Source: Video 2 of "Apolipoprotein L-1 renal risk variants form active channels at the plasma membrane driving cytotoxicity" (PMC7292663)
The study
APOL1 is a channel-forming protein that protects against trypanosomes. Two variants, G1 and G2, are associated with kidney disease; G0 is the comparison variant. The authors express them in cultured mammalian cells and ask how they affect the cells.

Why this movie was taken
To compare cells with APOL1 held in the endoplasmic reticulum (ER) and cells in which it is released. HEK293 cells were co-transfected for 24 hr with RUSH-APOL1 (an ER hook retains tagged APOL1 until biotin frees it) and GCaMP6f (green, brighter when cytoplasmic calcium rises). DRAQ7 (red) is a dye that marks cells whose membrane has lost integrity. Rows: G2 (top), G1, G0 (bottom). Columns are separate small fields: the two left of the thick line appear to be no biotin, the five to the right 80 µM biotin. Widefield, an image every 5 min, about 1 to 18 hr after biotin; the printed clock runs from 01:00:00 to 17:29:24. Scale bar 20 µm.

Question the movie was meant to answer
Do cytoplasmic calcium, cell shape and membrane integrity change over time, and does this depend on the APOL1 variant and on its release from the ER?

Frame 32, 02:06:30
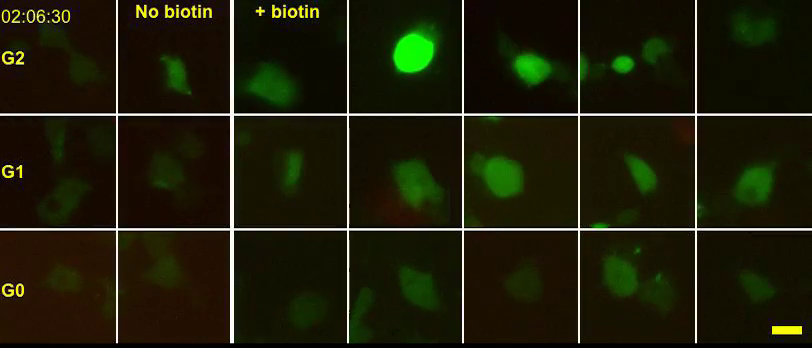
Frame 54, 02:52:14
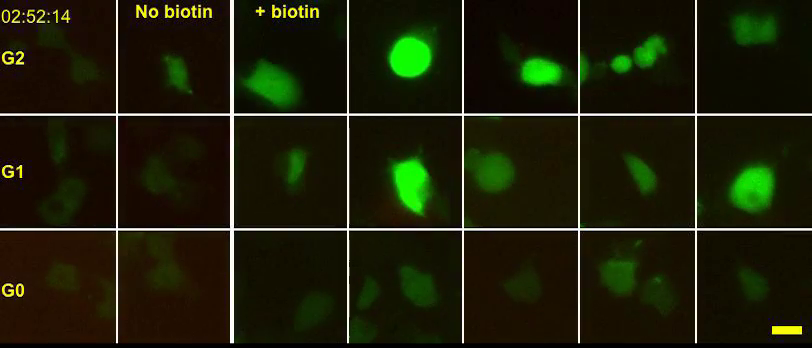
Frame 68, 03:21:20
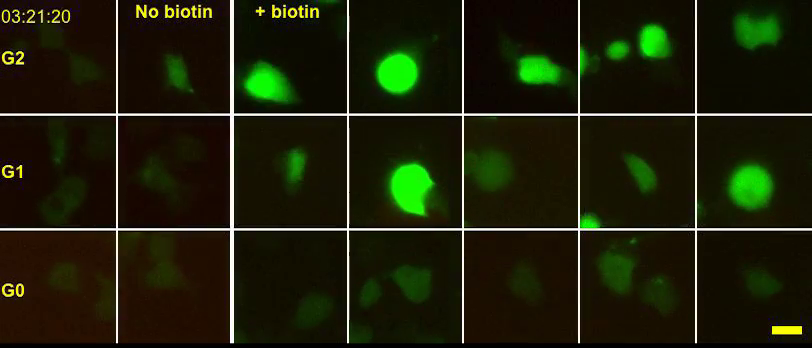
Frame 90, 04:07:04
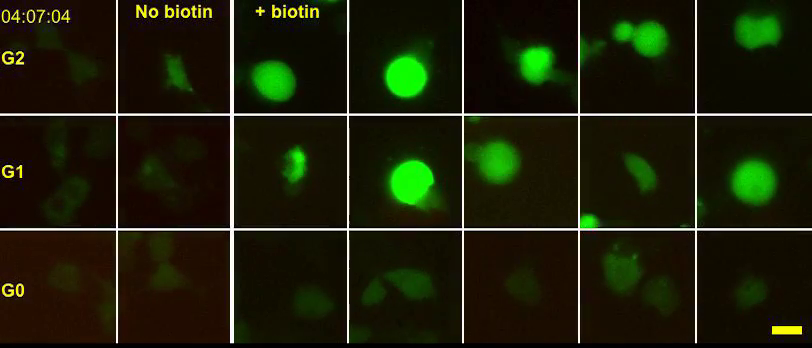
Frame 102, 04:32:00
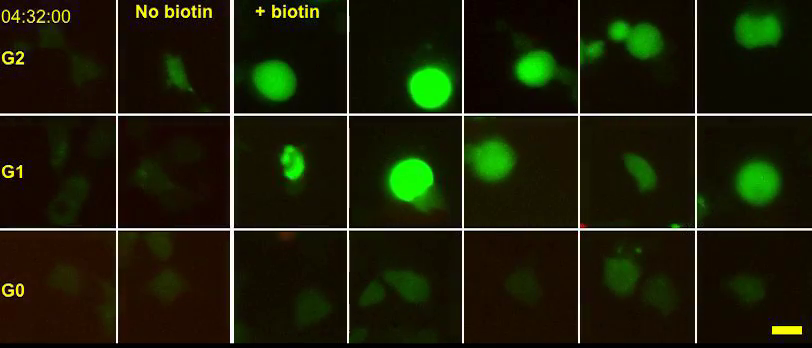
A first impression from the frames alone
Rounded cells become very large early, then hold their volume for hours before lysing. Against the scale bar these spheres are roughly 25-28 µm across. A detached HEK293 cell is usually nearer half that, so the volume gain would be several-fold. The pale G1 sphere is not saturated, so glare cannot explain its size. The G2 sphere reaches near-final size by about 2 hr and hardly grows until about 9 hr. The pale G1 sphere keeps its size from about 2:23 to about 12:30. An unopposed cation leak should swell a cell continuously to bursting. A plateau suggests something limits net salt entry, such as low chloride permeability, partial channel block or pumping. The surface area also needs a source, such as unfolded membrane or calcium-driven exocytosis. The plateau is seen; the volume gain and its causes are inferred.

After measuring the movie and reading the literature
One of eight swollen cells held its size
Kidney-derived cells carrying the risk forms of APOL1 round up into large balls that last for hours before bursting; of eight followed, one roughly kept its size for ten hours, two clearly went on enlarging, and five could not be sorted cleanly.

Cells that release the G1 or G2 form of APOL1 become large balls. The first reader proposed that they reach full size early, keep their volume for hours, and that something must therefore limit salt entry. The tests that would show this, real volumes and chloride or channel manipulation, do not exist in these files, so the cause stays open.

The size is real in projection. Each picture is stored twice, and the bar is 30 pixels for 20 µm. The three named spheres measure about 25-31 µm, while a small round neighbour and post-lysis nuclear spots are about 7-14 µm. No G0 field shows it. Published HEK293 cells average 7.9 µm radius, so several-fold swelling is plausible but inferred: a flattened disc fits as well as a sphere.

The hold is less general than proposed. Of eight treated HEK cells, one, the pale G1 sphere in field 3, roughly keeps its apparent volume for ten hours. Even it dips and rises again by 13-34% in the last three hours, with focus drift. Two, G1 fields 1 and 4, clearly enlarge, each about 1.8-fold and at three contours. The other five are mixed. The named G2 sphere gains 5-7% while fully in view, within error; its larger later gain is measured where the tile edge cuts it. G1 field 5 is level for three hours and then perhaps larger. G2 field 5 does not grow for four hours and then appears to surge before bursting. Among four CHO spheres, one is level, one grows then levels, and two grow before loss.

A plateau would not need a special limit. One pump-leak study states that swelling is strongly retarded as driving forces fall, and that an external osmolyte that cannot enter sets a finite volume. That work blocked a pump in lymphoid cells and found 1.4-fold, so it is a guide only. Low chloride permeability, block and pumping remain possible. Membrane supply by unfolding and vesicle fusion is already proposed for HEK293 cells.

The paper reports the core fact for this movie: cells 'remained swollen for 4-6 hr until lysis', and 12-18 hr in FT293 cells. The figures of this experiment plot calcium and DRAQ7, not size. Later APOL1 work measures swelling at 8 h and its rescue by a channel blocker.

What is left is small: cells differ in how size changes before bursting, and one may swell in two steps. Confocal volumes from before rounding to rupture would settle both.

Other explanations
1. Measurement limits (saturation, focus, tile edge) create or hide the plateau: about 25%. Decisive for G2 f2, which cannot be classed. Less likely for G1 f3, mostly unsaturated. Could also exaggerate growth in the two saturated growing cells, though three contours agree in each.
2. Flattened disc, not sphere: about 10%. Fits equal. Against: circularity 0.92-0.94, drifting objects, round membrane rim in one CHO cell. Not excluded.
3. Specific limit (low chloride permeability, VRAC, partial block, pumping): about 25% as a contributor, overlapping the main account. Untested.
4. Membrane area limit holds a taut cell: about 5%. Two cells kept enlarging; animal membranes bear little tension (established knowledge).
5. The level G1 cell simply has a smaller leak: compatible with the main account; APOL1 is not imaged.

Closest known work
PMC7292663 (source, opened): nearest; same cells, reports hours of remaining swollen before lysis; no size against time. Left as new: only that 1 of 8 is roughly level, 2 of 8 grow and 5 are unclear.
PMC8635019 (opened, passages): U937 pump block; explains why swelling is finite or retarded; different trigger, 1.4x.
PMC10904047 (opened, passages): APOL1 G1 in T-REx-293, swelling at 8 h quantified and prevented by VX-147; no time course to lysis in the passages read.
PMC4355067 (opened, passages): HEK293 radius 7.9 µm, hypotonic swelling 1.6x then recovery; membrane from microvilli and vesicle fusion.
PMC5420573, PMC3513597, PMC8299559: abstracts only; pump-leak size control and necrotic swelling.

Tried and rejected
Sphere against disc fitting: no discrimination. Largest-object half-max tracking: contaminated by edges and neighbours, replaced by circle fits at three contours. G1 f4 circle fits failed on an oval cell, replaced by ellipses. Integrated fluorescence as volume: not used, GCaMP depends on calcium. Video 1 largest-round-object series: different objects each time, and uninduced controls also give objects up to 26.5 µm. Video 3 G2 f1, f3, f4, f5 gave no isolated sphere. My earlier reading that the named G2 sphere certainly grew was dropped: its uncut window does not show it.

